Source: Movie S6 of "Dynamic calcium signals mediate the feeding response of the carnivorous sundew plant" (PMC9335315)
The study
The authors made transgenic sundew plants (Drosera spatulata) that express the calcium reporter GCaMP3, and imaged cytoplasmic calcium in leaves given live flies, mechanical touch or salt solution. The leaves carry hairs called tentacles, most of which have a sticky glandular head.

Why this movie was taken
Captured prey gives both mechanical and chemical stimuli, and this movie tests a mechanical one alone. A leaf of a GCaMP3 plant is touched gently by hand with a fire-polished glass Pasteur pipette; harder touch was filmed separately. The plant, a small rosette, is imaged under a fluorescence dissecting microscope in one panel. GCaMP3 fluorescence rises when calcium rises; the display is in false colour, apparently blue for low and green for higher signal (no colour key is given). The printed clock (min:s) runs from 00:00 to 01:04 over 17 frames, about 4 s apart. In the matching figure the touch is at 00:00; the movie's own caption does not state the time or which leaf. Scale bar 2.5 mm.

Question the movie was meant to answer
Does calcium signal change in the plant after a gentle touch to a leaf, and if so where, when and for how long?

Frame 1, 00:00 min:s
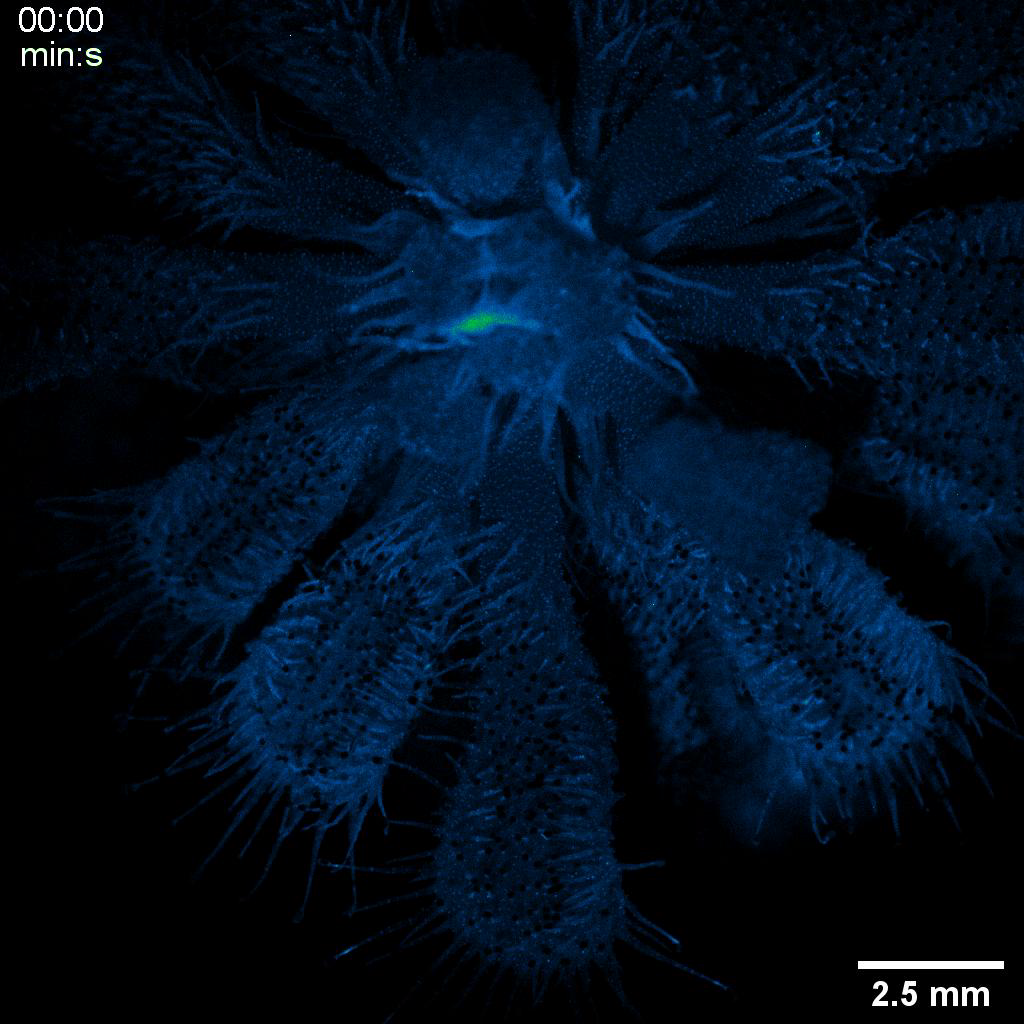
This sundew rosette is a set of traps around one growing centre: each leaf has a petiole leading to a blade covered in tentacles, stalked outgrowths mostly tipped with a gland that secretes sticky mucilage. In sundews generally, struggling prey deflects the tentacles and triggers electrical signals, and bending follows; chemical cues from the prey then help sustain bending and switch on jasmonate signalling and digestive secretion. Cytoplasmic calcium is a candidate link, since mechanical strain can open calcium-permeable channels in plant membranes. A gentle touch with smooth glass supplies force without food, so it asks whether mechanics alone raises calcium, and whether any rise stays in the touched cells or spreads.

At this moment the leaves look at rest. GCaMP3 is low and fairly even across blades, petioles and tentacle stalks, with no leaf standing out, and the marginal tentacles extend outward. The gland heads look dark, probably because their pigment absorbs light, so their calcium may be poorly reported. The one bright patch lies in the crown among the youngest tissues; it could be locally high calcium, strong reporter expression or autofluorescence, and one frame cannot separate these. No pipette is recognisable, so if touch occurs now, no leaf response is yet visible.

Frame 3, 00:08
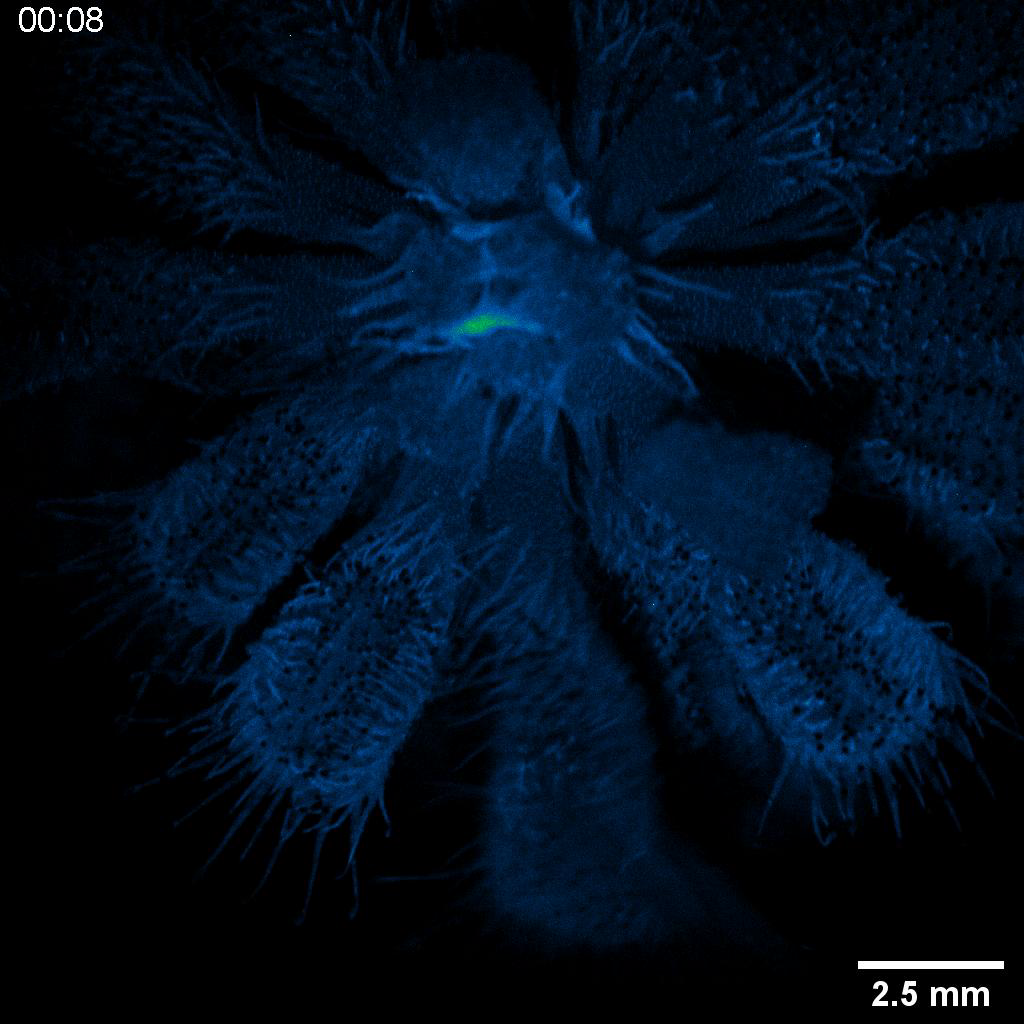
The leaf extending from the lower side of the rosette is now under mechanical load, making it the likely touched leaf. It rests unchanged through 00:04, but by 00:08 its blade has swung sideways and left the focal plane while its petiole stays anchored at the crown. Sundew blades generally curl over minutes to hours, so a shift within about 4 s is almost certainly passive, from pushing by the pipette; a faint haze beside the blade tip may be the glass itself.

Bending should strain the blade and petiole, and probably tentacle stalks where the glass meets them, yet GCaMP3 shows no clear rise there or in neighbouring leaves. Either the strain is below the threshold for calcium entry or the response has not developed; defocus could also hide a small local rise. The crown patch stays steady, which favours a standing signal, such as strong expression or autofluorescence, over a touch-evoked calcium transient.

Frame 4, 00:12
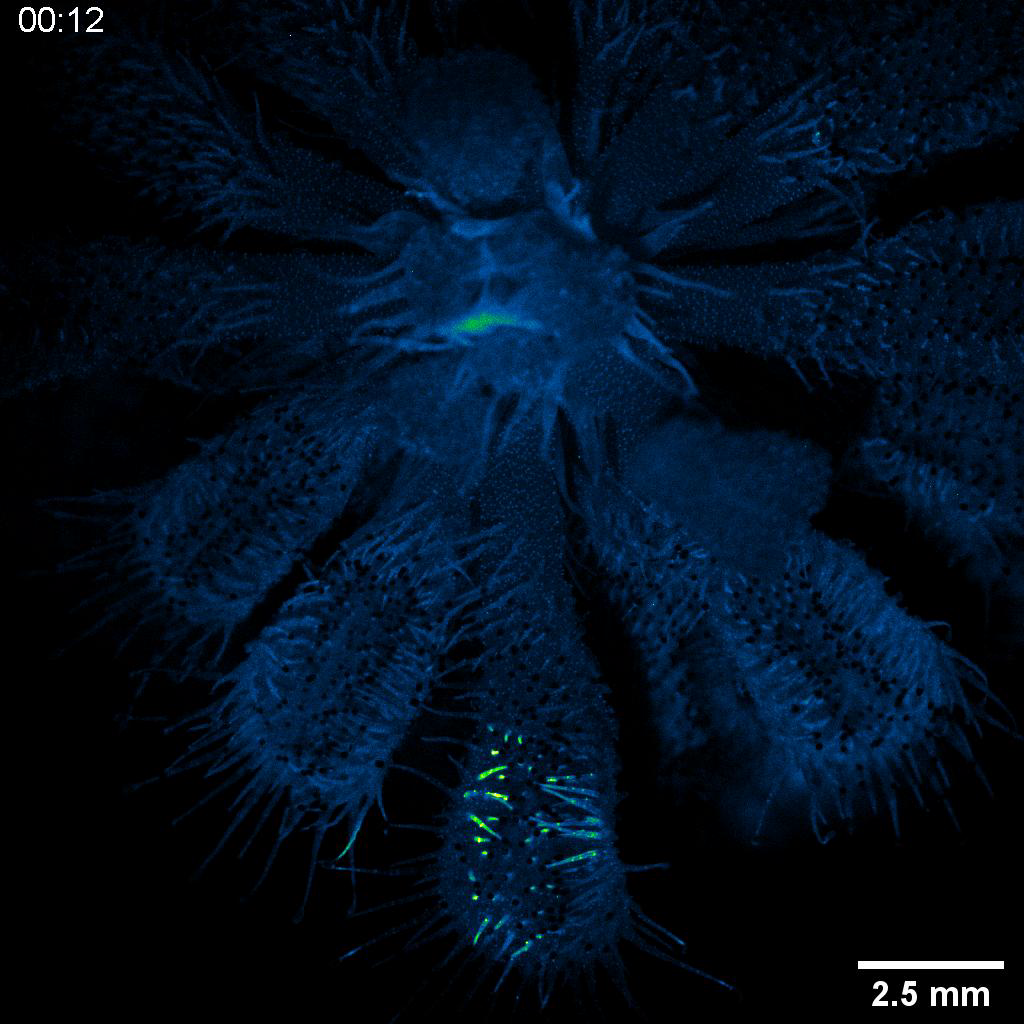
The touched leaf now answers with a calcium rise, strongest in individual tentacles. Its blade has swung back into focus, as expected once the glass lifts, and GCaMP3 is high along the stalks of a subset of tentacles on both sides of the outer blade, while more basal tentacles and most marginal ones stay low. Refocusing alone would not brighten only some stalks. Deflecting tentacles probably opened mechanosensitive or voltage-gated calcium channels; the petiole, which was bent too, shows almost nothing. The blade surface between the lit tentacles is also modestly above rest already, so calcium is not confined to stalks.

In other sundew work, touching a tentacle head depolarises it and sends action potentials to the stalk base but not into the trap tissue (PMC10181276). Calcium could accompany them, but 4 s sampling hides any direction of travel. A rise this large would probably have shown through the blur at 00:08, so most of it developed in the last 4 s.

One marginal tentacle on the adjacent leaf also brightens alone. Its tip lay across a marginal tentacle of the touched blade and shifted when that blade was pushed, so it was probably tugged directly rather than reached by a signal through the plant. The crown patch is unchanged.

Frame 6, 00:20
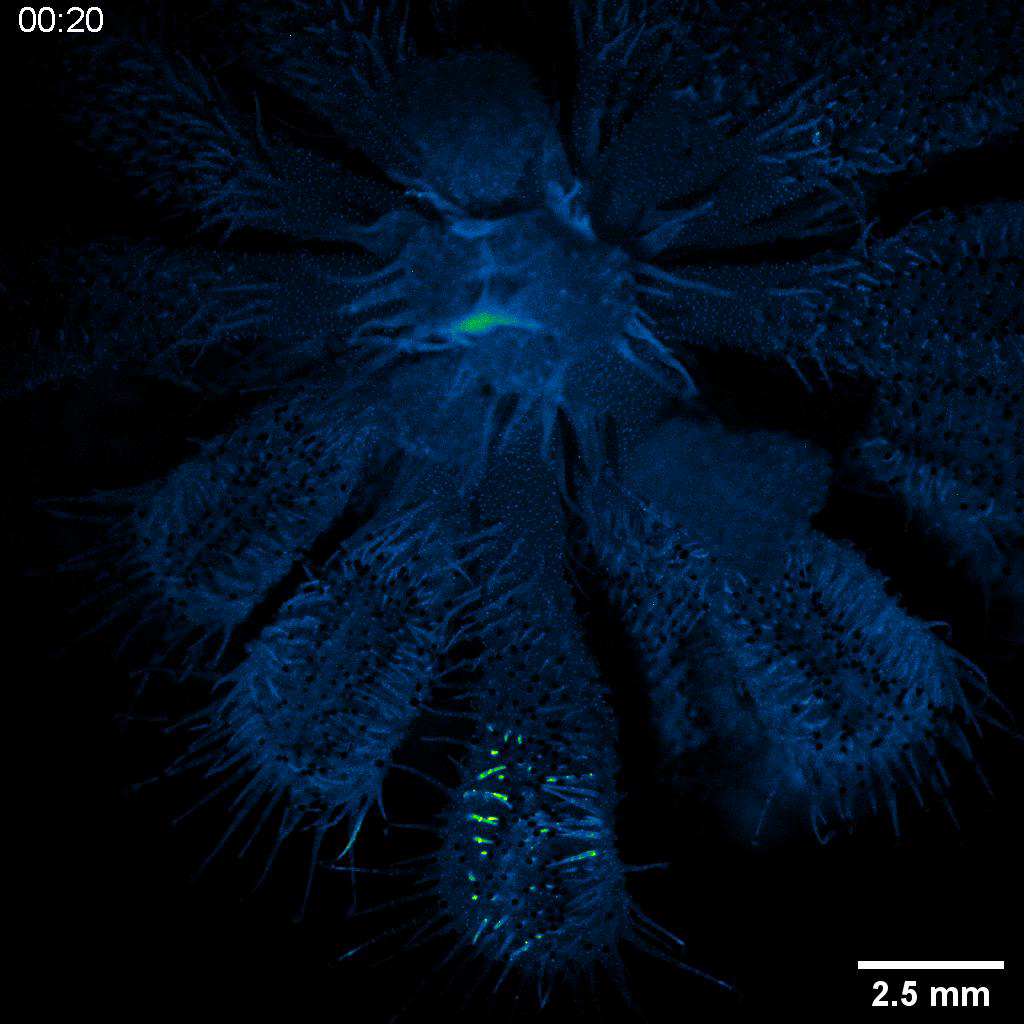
The responding tentacles are now starting to clear their calcium at unequal rates, while the blade tissue between them is still gaining it. GCaMP3 dims along several long stalks on one flank of the touched blade between 00:12 and 00:20, while short stretches of stalk on the opposite flank stay bright. Over the same 8 s the centre of the outer blade brightens further, to about twice its resting level, filling in between the lit tentacles. Because it rises as the stalks fade, it is not just their scattered light. Calcium, or a signal that raises it, has probably passed from tentacle bases into the adjoining blade; direct strain of the blade by the glass is another possibility.

The spread is local. No clear new group of tentacles is recruited, and the basal blade and petiole stay low, so no wave is travelling toward the crown. In the stalks, pumps and exchangers probably return calcium to baseline, and flank differences could reflect stronger deflection or later onset. The lone marginal tentacle next door holds its calcium at or near its peak through 00:20 without recruiting neighbours, which fits a direct tug.

One bright stalk pivots by 00:16, then holds still. That abrupt shift is more likely recoil, perhaps from stretched mucilage, than active bending.

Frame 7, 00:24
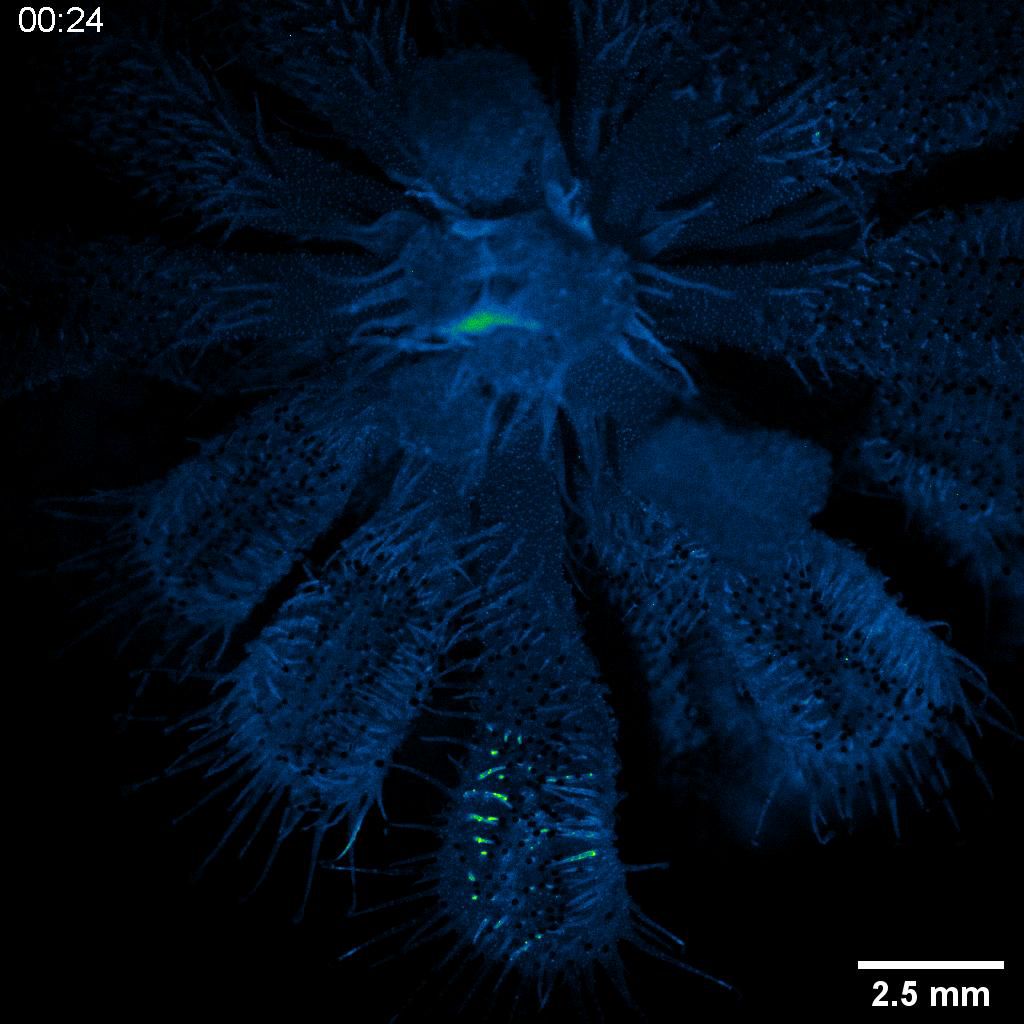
The touched leaf's stalks are still clearing calcium slowly, while the blade tissue between them has stopped gaining it and holds at about twice its resting level. Between 00:20 and 00:24 GCaMP3 dims further in stalks near the blade tip and in many of the short stretches on the slower flank, although these remain bright, as does one stalk on the flank that faded first. They have now been high for about 12 s, longer than GCaMP3's own decay, which takes well under a second in heart muscle cells (PMC4630588). Cytoplasmic calcium itself is therefore probably still raised, through slow removal or continued entry, perhaps where stalks remain strained by stuck mucilage.

The whole rosette brightens slightly and all at once at 00:24, most on raised surfaces and on leaf edges facing one side; with no advancing front, this looks like stray light rather than a systemic calcium wave. Apart from that, the petiole, crown and neighbouring blades show no rise, so the signal stays in the stimulated tentacles and the blade around them. The lone marginal tentacle next door is still well above rest. No tentacle visibly bends, so this calcium rise has not yet been followed by movement.

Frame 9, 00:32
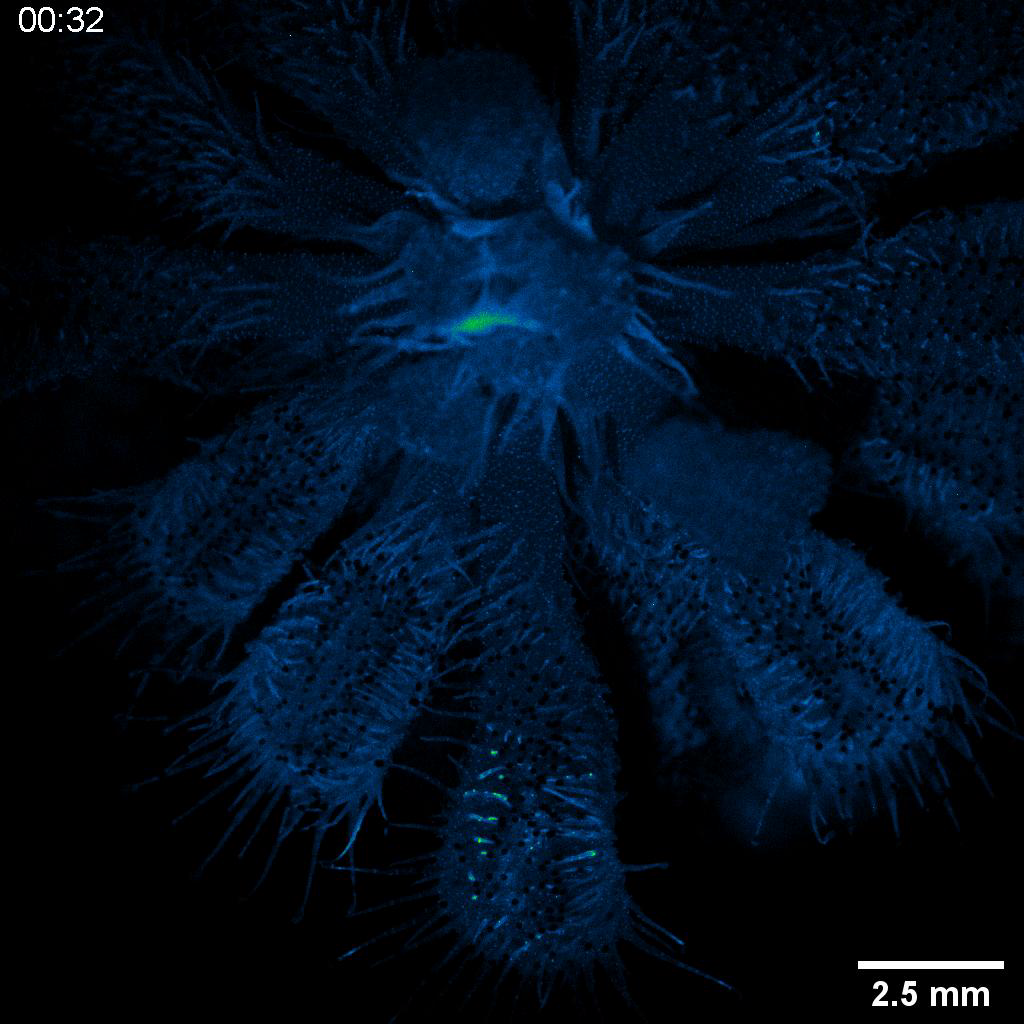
The touched leaf is now clearing calcium from every responding region, including its slowest tentacles. GCaMP3 falls through 00:28 to 00:32, and the flank that had stayed bright now fades as well, its lit stalk stretches shrinking to small spots. The one persistent stalk on the other flank dims along its length and stays bright mainly at the end nearer the leaf margin. Cells within a stalk may therefore recover at different rates, perhaps because entry or strain was greatest there, though a shrinking spot could also be the peak of an evenly falling signal. The blade tissue between the tentacles has also begun to fall but is still about twice its resting level; it rose later than the stalks and is clearing later.

Calcium has stayed high for about 20 s in these cells, so recovery is gradual. The slight brightening of the whole rosette persists at 00:28 and vanishes by 00:32. That abrupt, plant-wide end again fits stray light, and it slightly exaggerates the calcium fall between those two times.

The petiole and neighbouring blades show no spreading rise, and no tentacle bends. A fast leaf-to-leaf signal would probably have appeared by now, which favours a local response to gentle touch.

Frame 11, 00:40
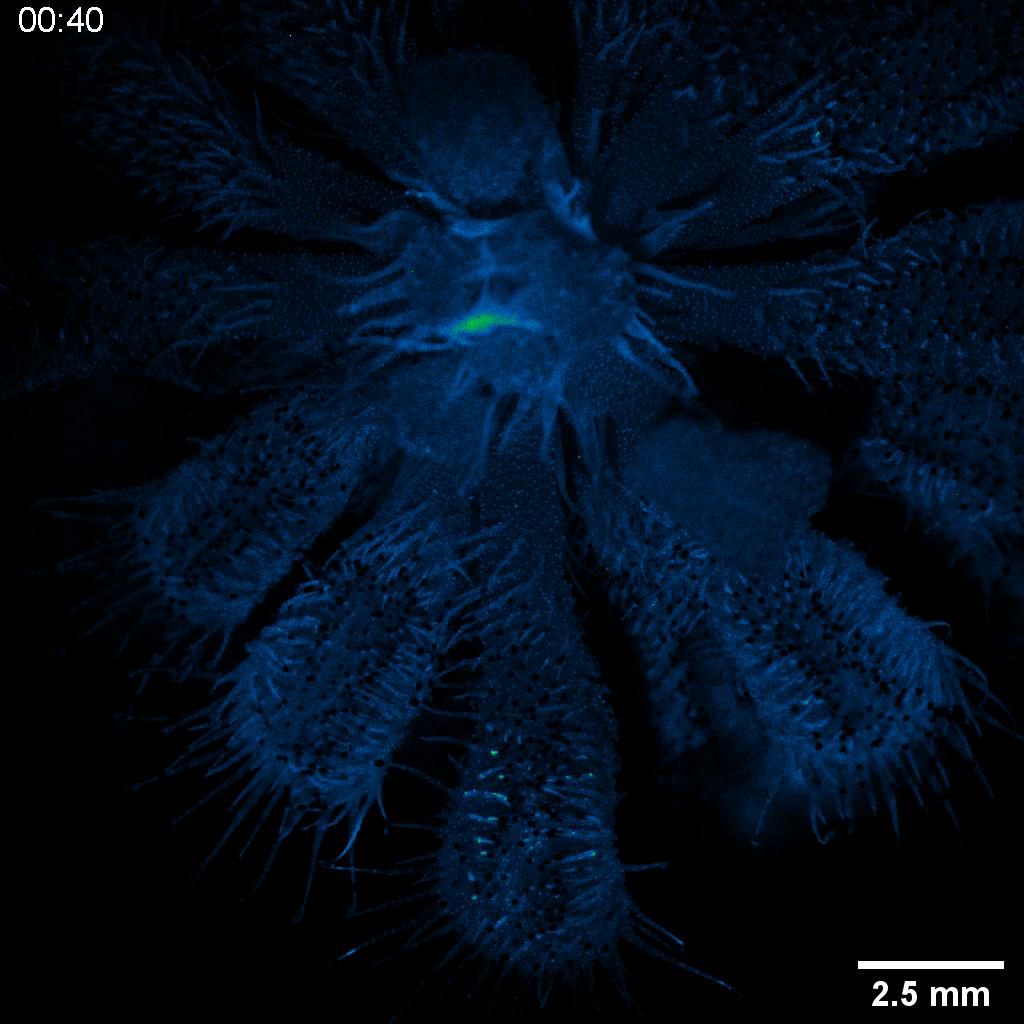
The touched leaf is in the slow tail of its calcium response: its last tentacles are still clearing, but the decline is now gradual. GCaMP3 dims a little at 00:36 and again by 00:40. What remains in the tentacles are weak spots in the same stalks on both flanks, and the persistent stalk keeps only a faint bright end. These cells have stayed above rest for nearly 30 s. The blade surface among the tentacles also dims slowly, yet remains clearly above its level before the touch.

The stalk spots fade in place rather than moving along the stalks, which suggests local recovery rather than a travelling signal. Some cells probably started from a higher peak, or still admit a little calcium while pumps and exchangers work against it; uneven reporter expression could also make them stand out, but cannot alone explain a level above their own starting point.

The petiole and crown show no new rise, neighbouring blades show no clear one, and the tentacles hold their posture. So far, this gentle touch has produced a calcium signal without visible bending.

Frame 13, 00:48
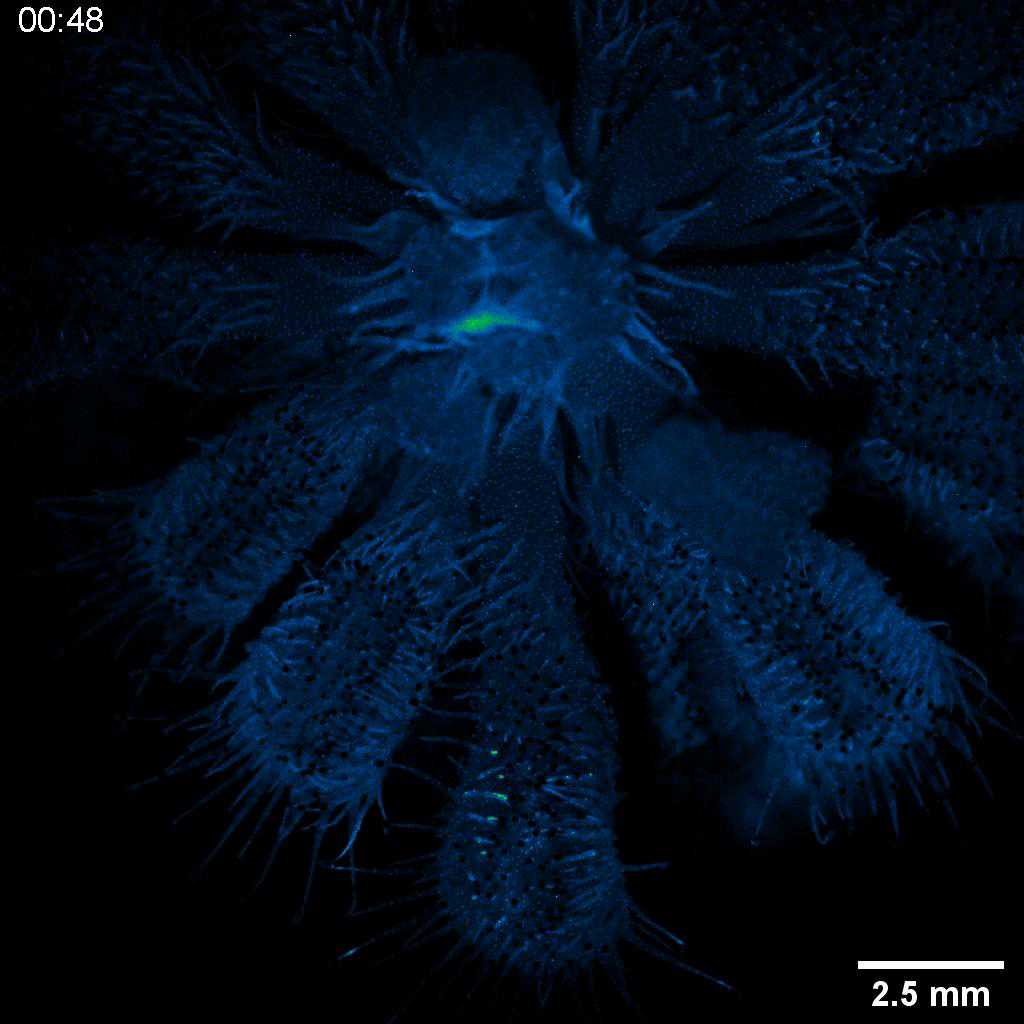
The touched leaf's tentacles have stopped recovering together: one flank is still falling toward rest, while a few stalks on the other have reversed and are slowly gaining calcium again. The persistent stalk on the flank that cleared first keeps losing its bright end. On the opposite flank, most spots have levelled off, but the midline-facing end of one stalk has brightened through 00:44 and 00:48, by about a fifth since 00:40, and a neighbouring stalk has begun to follow. The outer end of the first stalk does not brighten, so the gain is local within the stalk.

The decay thus has a fast early phase and a slow residue more than 30 s old, to which these cells may now be adding renewed entry or release from stores, perhaps under lingering strain. Reporter level alone would not make the signal grow.

The blade tissue between the tentacles has levelled off, still well above its starting level. The petiole and neighbouring leaves show no new rise, and no tentacle visibly bends, which further supports a local response.

